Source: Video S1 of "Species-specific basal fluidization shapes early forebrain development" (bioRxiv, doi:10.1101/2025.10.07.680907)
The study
The authors grow cerebral organoids from human, gorilla, chimpanzee and mouse stem cells and inject fluorescent oil microdroplets between the cells of the neuroepithelium (the early neural progenitor layer, forming buds around a lumen) to compare tissue dynamics and mechanics across species and stages.

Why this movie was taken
It is an example of the droplet assay in an untreated human iPSC-derived organoid at day 10 (label: "human day 10"; the caption does not say which human line). Single panel, live confocal imaging. Red: the injected oil droplet (droplets in the study are 7-15 µm in radius, PEG-coated so cells do not stick, imaged at least 5 h after injection). White/grey: nuclei, labelled with mCherry-NLS. The coloured line is the tracked droplet trajectory, blue at the start and red at the end; the whole track is already drawn in the first frame. Frames are 5 min apart, printed clock 0 to 205 min. Scale bar 20 µm. Apical and basal sides are not labelled in the frames.

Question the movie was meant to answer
Does the droplet's position in the tissue change over time, and if so, how and in which direction?

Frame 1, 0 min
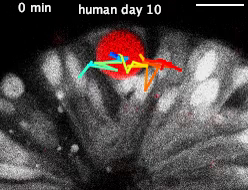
The tissue is a human neuroepithelial bud, a pseudostratified layer in which each progenitor normally spans from an apical end at the lumen to a basal end at the outer surface. In such epithelia, nuclei shuttle along this axis with the cell cycle, moving apically to divide and returning basally, so crowded cells constantly push past one another. The PEG-coated droplet cannot crawl or adhere; lodged between cells, it is a passive probe that goes where cell pushing, crowding or tissue flow carries it.

The progenitors here are radially arranged: elongated mCherry-NLS nuclei and fainter cell bodies, probably showing some cytoplasmic reporter, converge on a dark zone that is probably the lumen. The outer edge is then probably basal, though neither side is labelled. The droplet, about 10 µm in radius and so wider than the neighbouring nuclei, sits just beneath that edge, with bright nuclei packed against its inner face. It is nearly round, so the cells are not visibly deforming it.

The pre-drawn track predicts back-and-forth movement mainly along the outer surface, with only brief inward excursions and no sustained travel toward the lumen. The coming frames must show whether the droplet moves past its neighbours or the whole tissue carries it.

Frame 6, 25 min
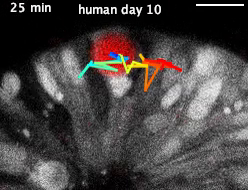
The droplet is being jostled sideways beneath the probable basal surface, with no progress toward the lumen. It drifts about 4 µm along the surface over the first 20 min, then gives back part of that, a net shift of about 3 µm against its diameter of almost 20 µm. The nearest nucleus on the side it moves toward shifts sideways by a similar amount and so does the cleft behind it, while nuclei farther along the opposite flank hardly move. So the droplet mostly travels with its immediate neighbours, probably through local cell rearrangement or pushing, rather than slipping past them. The next nucleus along moves only 1-2 µm sideways but about 5 µm toward the lumen, which fits nuclear shuttling.

The droplet's softer rim suggests that it or the focal plane has moved in depth, so the apparent replacement of the two nuclear masses under it by a single wedge-shaped one may be partly a change of optical section.

Deep in the layer, to one side of the lumen, a large round labelled cell appears. It may be a progenitor rounding up for division, which would fit the lumen being apical. The NLS reporter does not mark chromosomes, so shape alone cannot confirm it.

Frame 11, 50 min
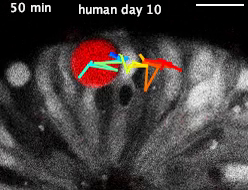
The neuroepithelium lets the droplet go suddenly: after 20 min of jostling within about 5 µm, which first carries it back past its starting place, it jumps about 11 µm along the probable basal surface between 45 and 50 min. That is roughly one droplet radius, with no clear gain toward the lumen, since its slight inward shift largely follows the curved outer edge.

The progenitors on the advancing side do not move away as far. Their elongated bodies bend around the droplet, while a rounded cell farther along shifts only about 2 µm in the same step, and toward the droplet rather than away from it. This time the droplet therefore moves relative to its neighbours, unlike the earlier shared drift. A bright cell now borders its vacated side, probably filling in behind; nuclear shuttling or a brief loosening of cell packing could have driven the hop. The dark pockets deep to it may be unlabelled cells or fluid gaps.

Changing focus prevents following single nuclei with confidence. The rounded cell near the lumen is no longer recognisable by 30 min, and a second one, about 15 µm wide, stands on the lumen's other flank from 30 to 40 min. Such rounding beside the lumen fits apical mitosis, but neither cell is seen to divide.

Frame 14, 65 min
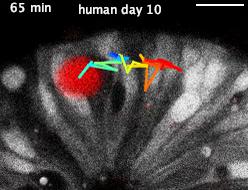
The epithelium holds the droplet for another 10 min, then pushes or releases it obliquely inward. The droplet stays within about 2 µm of its last position until 60 min, then shifts roughly 7-8 µm in one 5 min step. This step has a real inward part, because several µm of tissue now separate the droplet from the probable basal surface. Its dimmer, blurred profile at 55 and 60 min suggests that it also moved in depth, or that the focal plane drifted.

The rounded cell on the advancing side shifts only about 2 µm, so the droplet again moves relative to its neighbours. Nuclei crowd its leading and inner faces, which may oppose further travel toward the lumen. Behind it, the dark pocket lengthens along the cell axis, consistent with local packing changing.

On the opposite flank, a bright oval nucleus, probably the same one throughout, slides some 8 µm toward the lumen. That fits apical nuclear migration, a plausible source of such pushing, but it is too far away to be shown as the cause.

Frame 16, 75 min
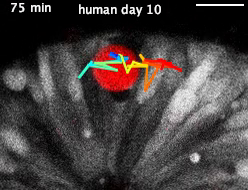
The epithelium reverses the droplet's inward excursion and sends it back the way it came. Between 65 and 70 min the droplet moves about 6 µm, mostly outward toward the probable basal surface. It then hops about 12 µm sideways by 75 min, ending laterally near its starting place and only 5-6 µm deeper.

The rounded cell on the abandoned side barely moves, so the droplet again passes its neighbours rather than riding a tissue-wide flow. Elongated cells now stand straight where it sat, consistent with progenitors springing back or refilling the space. The droplet now overlies the outer part of the former dark pocket, leaving a dark crescent beneath it. That pocket was perhaps a soft, low-resistance path, though the droplet's sharper rim suggests depth also changed.

The bright oval nucleus on the far flank, which had slid toward the lumen, now stays within about 2 µm. Its migration therefore is unlikely to have driven this hop; a nearer packing change is more plausible.

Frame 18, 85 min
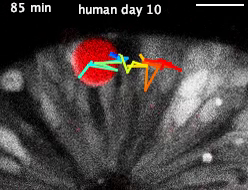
The epithelium reverses the droplet again, sending it back along the probable basal surface toward the side it had just left. This time it moves in two steps, about 5 µm and then 4 µm, and ends roughly 3 µm farther from the lumen, almost against the outer edge. These are lateral swings, so earlier inward motion is not building into apical travel.

The far rounded cell on the advancing side moves only about 2 µm, so the droplet is again displaced relative to its neighbours. A thin labelled rim along its leading and inner faces is probably progenitor material pressed against it. On its trailing side, the deeper part of the dark gap seen at 80 min narrows to a sliver by 85 min, so cells probably close in there within minutes. Just under the surface, however, a dark pocket stays open where the droplet had been, and could offer an easy way back.

On the advancing flank, an elongated nucleus appears some 12 µm closer to the lumen. Inward nuclear migration could vacate basal space for the droplet, but that is fast for such movement, and a changed optical section may contribute.

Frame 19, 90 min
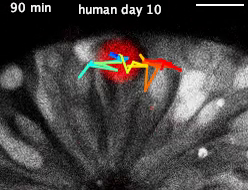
The epithelium throws the droplet back once more, moving it about 10 µm along the probable basal surface in a single 5 min step, with no gain toward the lumen. After 90 min of repeated swings, it lies only 2-3 µm from where it started, so the motion has been mostly back and forth.

The rounded cell on the abandoned side shifts only about 1 µm, so the droplet again passes its neighbours. It moves into the dark pocket left just under the surface. A persisting soft or fluid-filled path could explain the easy return.

Where the droplet sat, the thin labelled rim gives way to a broad bright body. This is probably a progenitor nucleus that had been squeezed aside and is now springing back, possibly pushing the droplet. The droplet's dimmer, softer edge means that a depth change may contribute.

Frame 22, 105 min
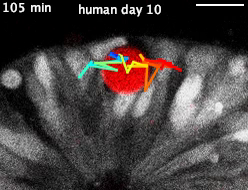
The epithelium first holds the droplet against its probable basal edge, then displaces it inward in one step. Until 100 min the droplet moves sideways by only about 1 µm and outward by about 3 µm. By 105 min it has shifted about 7-8 µm toward the lumen. That leaves it only 3-5 µm deeper than at 90 min, another short excursion rather than established apical travel. The far rounded cell stays within about 1-2 µm and the outer edge largely holds, so the tissue did not carry the droplet inward.

A bright nucleus now lies flattened and bent over the droplet's outer face. It may have wedged in and pushed, or filled space the droplet left; 5 min sampling cannot separate these. The progenitor body I suggested was springing back lengthened beside the droplet without driving it sideways, which weakens that idea.

Two elongated nuclei now abut the inner face and could resist further descent. However, their abrupt appearance, as the droplet fades and then sharpens, suggests that movement in depth or focus contributes.

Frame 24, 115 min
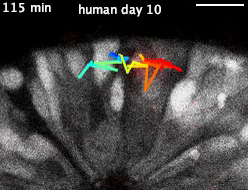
The epithelium undoes most of the inward excursion within one step. By 110 min the droplet has moved about 5 µm outward and 3-4 µm sideways, until its rim meets the probable basal edge. The two elongated nuclei on its inner face follow it outward by roughly 3 µm, so they may be pushing it or filling the space it leaves. The nucleus that lay bent over its outer face, if it is the same one, now stands beside it along the cell axis. Any inward wedging was therefore brief, and this nucleus has probably straightened as the droplet slid off it.

By 115 min the droplet is only a faint haze, perhaps 4-5 µm farther sideways, but its in-plane position is uncertain. Nuclei elsewhere also change outline and one inner-face nucleus is almost lost, which points to a shifted optical section, though the droplet may also have moved in depth. The far rounded cell and lumen barely move, arguing against lateral tissue flow. There is still no lasting travel toward the lumen.

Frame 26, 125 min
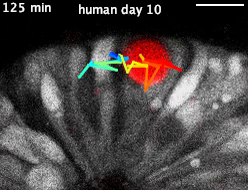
The epithelium still holds the droplet under its probable basal surface; most of the change here is probably in depth. After two faint frames, the droplet returns at 125 min as a sharp, nearly round disc about 18-19 µm across, within 2 µm of where its haze lay at 115 min. At 120 min the haze sat 4-5 µm back along the surface, but its centre is too uncertain to call that a hop. The droplet now lies about 11 µm along the surface from its start, with its outer rim nearly at the edge and no lasting gain toward the lumen.

Beside it, a bright nucleus changes from plump oval to narrow spindle and shifts 3-4 µm basally, consistent with squeezing or nuclear shuttling. The far rounded cell is absent at 125 min and other nuclei look different, so a changed optical section probably contributes. Beside the lumen on that flank, a large round labelled cell appears, possibly a progenitor rounding up for an apical division. The lumen and outer edge stay in place, again arguing against wholesale lateral flow.

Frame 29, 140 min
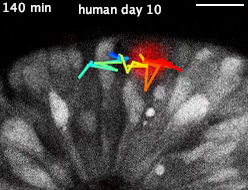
The epithelium squeezes the droplet briefly outward, then lets it settle back, so the apparent rest over these 15 min hides another reversal. By 130 min the droplet has moved 3-4 µm outward and 2-3 µm sideways, its rim flush with or slightly beyond the probable basal edge. It returns by 135 min and stays within 1 µm of its 125 min position. It shows a fuller profile at 130 min, about 21 µm wide, then becomes smaller and blurred, so movement in depth or focus is also involved.

Nuclei near it move in opposite directions. Beneath it, an elongated nucleus appears and slides or lengthens basally, its centre by about 10 µm from 130 to 140 min, until its tip meets the droplet's inner face. On the far flank, a spindle nucleus, probably the same one, slides about 7-8 µm toward the lumen. Both fit nuclear shuttling, although optical section changes may contribute. The droplet does not respond as the nearer nucleus arrives, so one nucleus probably cannot move it while the surrounding packing holds.

The round cell beside the lumen becomes smaller and brighter by 135 min and is gone at 140 min. That would suit a mitotic progenitor, but no daughters are recognisable.

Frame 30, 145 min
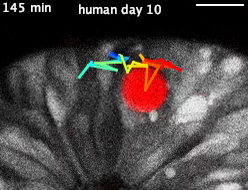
The epithelium now lets the droplet plunge inward, its deepest excursion so far: about 11 µm toward the probable lumen in 5 min, with barely 1-2 µm of sideways motion. Roughly 11 µm of tissue now separates it from the probable basal edge. The large bright nucleus on its flank moves only about 1 µm, and the lumen and outer edge hold, so the droplet passes its neighbours rather than riding tissue flow.

It moves against the elongated nucleus that had risen to its inner face, now visible only as a dimmer remnant beside and below it, probably squeezed aside or partly out of section. Dim cell material occupies the basal space it left; closure there could have pushed it. The small, compact bright bodies beneath it might be fragments of a dying cell, whose loss could open a path, but this is unproven. The droplet's change from haze to sharp disc means it also shifted relative to the focal plane. The pre-drawn track turns back here, so this is unlikely to become sustained apical travel.

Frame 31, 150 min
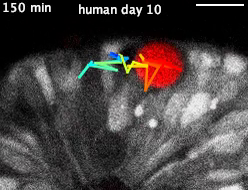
The epithelium expels the droplet from its deepest position within one step, moving it about 10 µm outward and 6 µm sideways, until its rim lies nearly flush with the probable basal edge. It does not retrace its inward path exactly, but the depth gained at 145 min is wholly lost. Ordinary packing here can therefore move a large passive body a full radius inward without holding it there.

The large bright flank nucleus shifts only 1-2 µm and the outer edge holds, so the droplet again passes its neighbours. Dim tissue now fills the space it left, and two plumper nuclei appear on either side below it. Progenitors squeezed aside may have recoiled or closed in, pushing it basally, but the changed nuclear pattern on the far flank suggests a shifted optical section too.

Two compact bright bodies remain deep to the droplet, still compatible with dying-cell fragments. They do not follow it outward, so nothing suggests that they pushed it.

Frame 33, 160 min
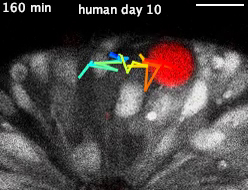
The epithelium swings the droplet back and forth again, and the rebound carries it to its greatest lateral distance so far. By 155 min the droplet retreats about 6 µm along the probable basal surface and 2 µm outward, its rim bulging slightly past the edge. By 160 min it reverses about 11 µm along the surface and 2 µm inward. It is now about 20 µm along the surface from its start, roughly its own diameter, yet still just beneath the edge. Lateral swings have therefore added up to a net shift, while inward ones have not.

Dim tissue occupies the vacated side at 155 min and yields again by 160 min, so the packing rearranges within minutes. The large flank nucleus slides 3-4 µm basally by 155 min and then holds, with a tapered apical end, consistent with basal nuclear return. The droplet first moves away, then returns beside it, so this nucleus neither clearly drives nor blocks it.

One compact bright body vanishes and a plump nucleus appears near the lumen, probably partly through a changed optical section.

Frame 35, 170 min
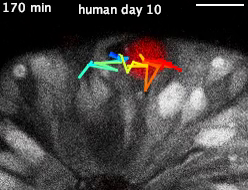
The epithelium again takes back much of the droplet's last lateral gain. The droplet retreats about 3 µm along the probable basal surface and 2 µm outward by 165 min, then about 8 µm farther along by 170 min. It is now roughly 10 µm from its start, down from 20 µm, so the net shift I described is only half held, and there is still no gain toward the lumen.

The bright nucleus beneath it shifts some 3 µm the opposite way during the larger step, while the outer edge and lumen hold, so the droplet again passes its neighbours. Dim cell material occupies the vacated side, and a dark gap lies ahead of it under a thin surface rim. Cells closing behind could have pushed it toward this looser space.

The droplet's fainter profile and several altered nuclei suggest that depth or focus also changed. The remaining compact bright body disappears, leaving the dying-cell idea untested.

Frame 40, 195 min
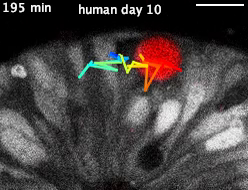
The epithelium keeps swinging the droplet along the probable basal surface, carrying it farther from its start than before. It moves about 10 µm sideways by 175 min and gives back 2-3 µm. By 185 min it advances 6-7 µm more and 2-3 µm inward, about 24 µm from its start, although it is then a haze whose centre is less certain. It returns roughly 8 µm by 190 min and then nearly rests. It remains about 15 µm along from its start, still just beneath the edge, so part of the lateral displacement persists, without apical travel.

At 175 min a nucleus lies flattened against its inner face like a cap, as local contact pressure would produce. By 195 min probably the same nucleus lies about 8 µm closer to the lumen and narrower, fitting apical shuttling. A small ring-like body far along the flank, probably not the rounded cell followed earlier, wanders by up to about 3 µm without net travel, arguing against wholesale flow.

Near the lumen, a dark round body about 15 µm wide appears at 180 min and gives way to two smaller ones by 190 min, perhaps an unlabelled progenitor dividing. Both are gone at 195 min, when another dark body appears on the lumen's other flank. Changing depth, evident from the droplet's blur, leaves division unproven.

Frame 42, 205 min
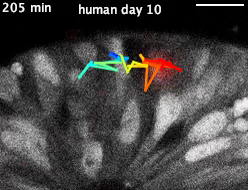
The epithelium ends the movie with the droplet held just beneath its probable basal surface. It drifts only 2-3 µm farther along by 200 min, then fades to a haze centred roughly 4 µm deeper. Nearby nuclei do not fill its place, so the droplet probably lies just out of section, and that inward shift is uncertain.

Beneath it, one nucleus slides 6-7 µm toward the lumen and lengthens, while its bright neighbour broadens and extends about 3 µm basally. These opposite movements fit nuclear shuttling, but the droplet follows neither. The dark round body that stood beside the lumen at 195 min is replaced by a narrow dark gap lying farther out along the cell axis, so it could be a cell or space that changed shape, or a different section. Nothing here confirms the division I suggested. A rounded labelled cell appears near the lumen just as abruptly.

Over 205 min, the droplet has shifted about 16 µm along the surface through repeated reversals, without sustained apical travel. Local packing probably yields readily sideways, while inward excursions recoil; the movie does not reveal what restores the droplet basally.

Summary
The human neuroepithelium behaves as a crowded but yielding packing of radial progenitors. They jostle a passive, non-adherent droplet beneath the probable basal surface. For 45 min the droplet stayed within 4-5 µm of its start. It then hopped repeatedly, often 5-12 µm in 5 min, first toward one flank (about 18 µm from its start at 65 min) and then toward the other (about 24 µm at 185 min). It ended near 16 µm. Inward excursions of about 7, 8 and 11 µm at 65, 105 and 145 min were largely reversed by the next frame. A rounded cell farther along the bud drifted about 6 µm over the first 50 min, then stayed within 3-4 µm through 115 min, while the outer edge and lumen largely held. The droplet therefore mostly passed its neighbours rather than riding tissue flow. Progenitors bent around it, and vacated spaces were sometimes refilled within minutes and sometimes stayed open as dark pockets. Nuclei slid both apically and basally, fitting nuclear shuttling, which in zebrafish retina is largely random apart from brief apical runs before mitosis (PMC2791877). None was shown to drive a hop. Large round cells beside the lumen (15-25, 30-40 and 125-135 min) fit apical mitosis, though none was seen to divide. Focus or depth changes made several steps uncertain.

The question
The droplet's position clearly changes, mainly back and forth along the outer surface. It ranges over about 42 µm laterally, but net displacement is about 16 µm, slightly less than one droplet diameter (compare 0, 65, 185 and 205 min). It makes no sustained travel toward the probable lumen: the 145 min plunge is undone at 150 min. At the end its haze may lie about 4 µm deeper, but its centre is uncertain. In the companion movie with the same 5 min sampling, a gorilla day 10 droplet never moves more than 1 µm per frame, while two human day 10 droplets make steps of 7-9 µm, so such hops are not inherent to the assay. The movie answers the question partly. In-plane motion is clear, but depth is unmeasured (hazes at 115 and 205 min), apical and basal sides are inferred, and one droplet cannot separate a directional bias from chance. The movie does not show what force moves it.

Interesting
1. Inward displacements recoil, whereas lateral ones partly persist. Typical (root-mean-square) lateral displacement grows from about 5 µm over 5 min to about 16 µm over 80 min, while inward-outward displacement stays at 3-4 µm over either interval. Successive lateral steps also tend to reverse, so the difference is one of degree. Deep packing may be elastic or crowded, with lateral contacts rearranging more easily. Confidence is moderate for the pattern and low for the mechanism. Three-dimensional tracking of many droplets, with and without myosin inhibition, would test it.

2. The droplet stays nearly round, while a nucleus lies flattened against it at 175 min. Uneven local stress is probably small compared with the droplet's surface tension, and nuclei may be softer than the droplet. Confidence is moderate, since focus alters outlines. Measuring three-dimensional droplet shape with calibrated interfacial tension, alongside nuclear strain, would test this.

3. Dark pockets beside the droplet (0, 75, 150 and 205 min) sometimes lay on its path, as at 75 and 90 min. They could be fluid gaps easing its movement, unlabelled cells, or spaces made by the droplet itself. Confidence is low. A membrane label plus extracellular fluorescent dextran would distinguish them, with droplet-free regions as controls.

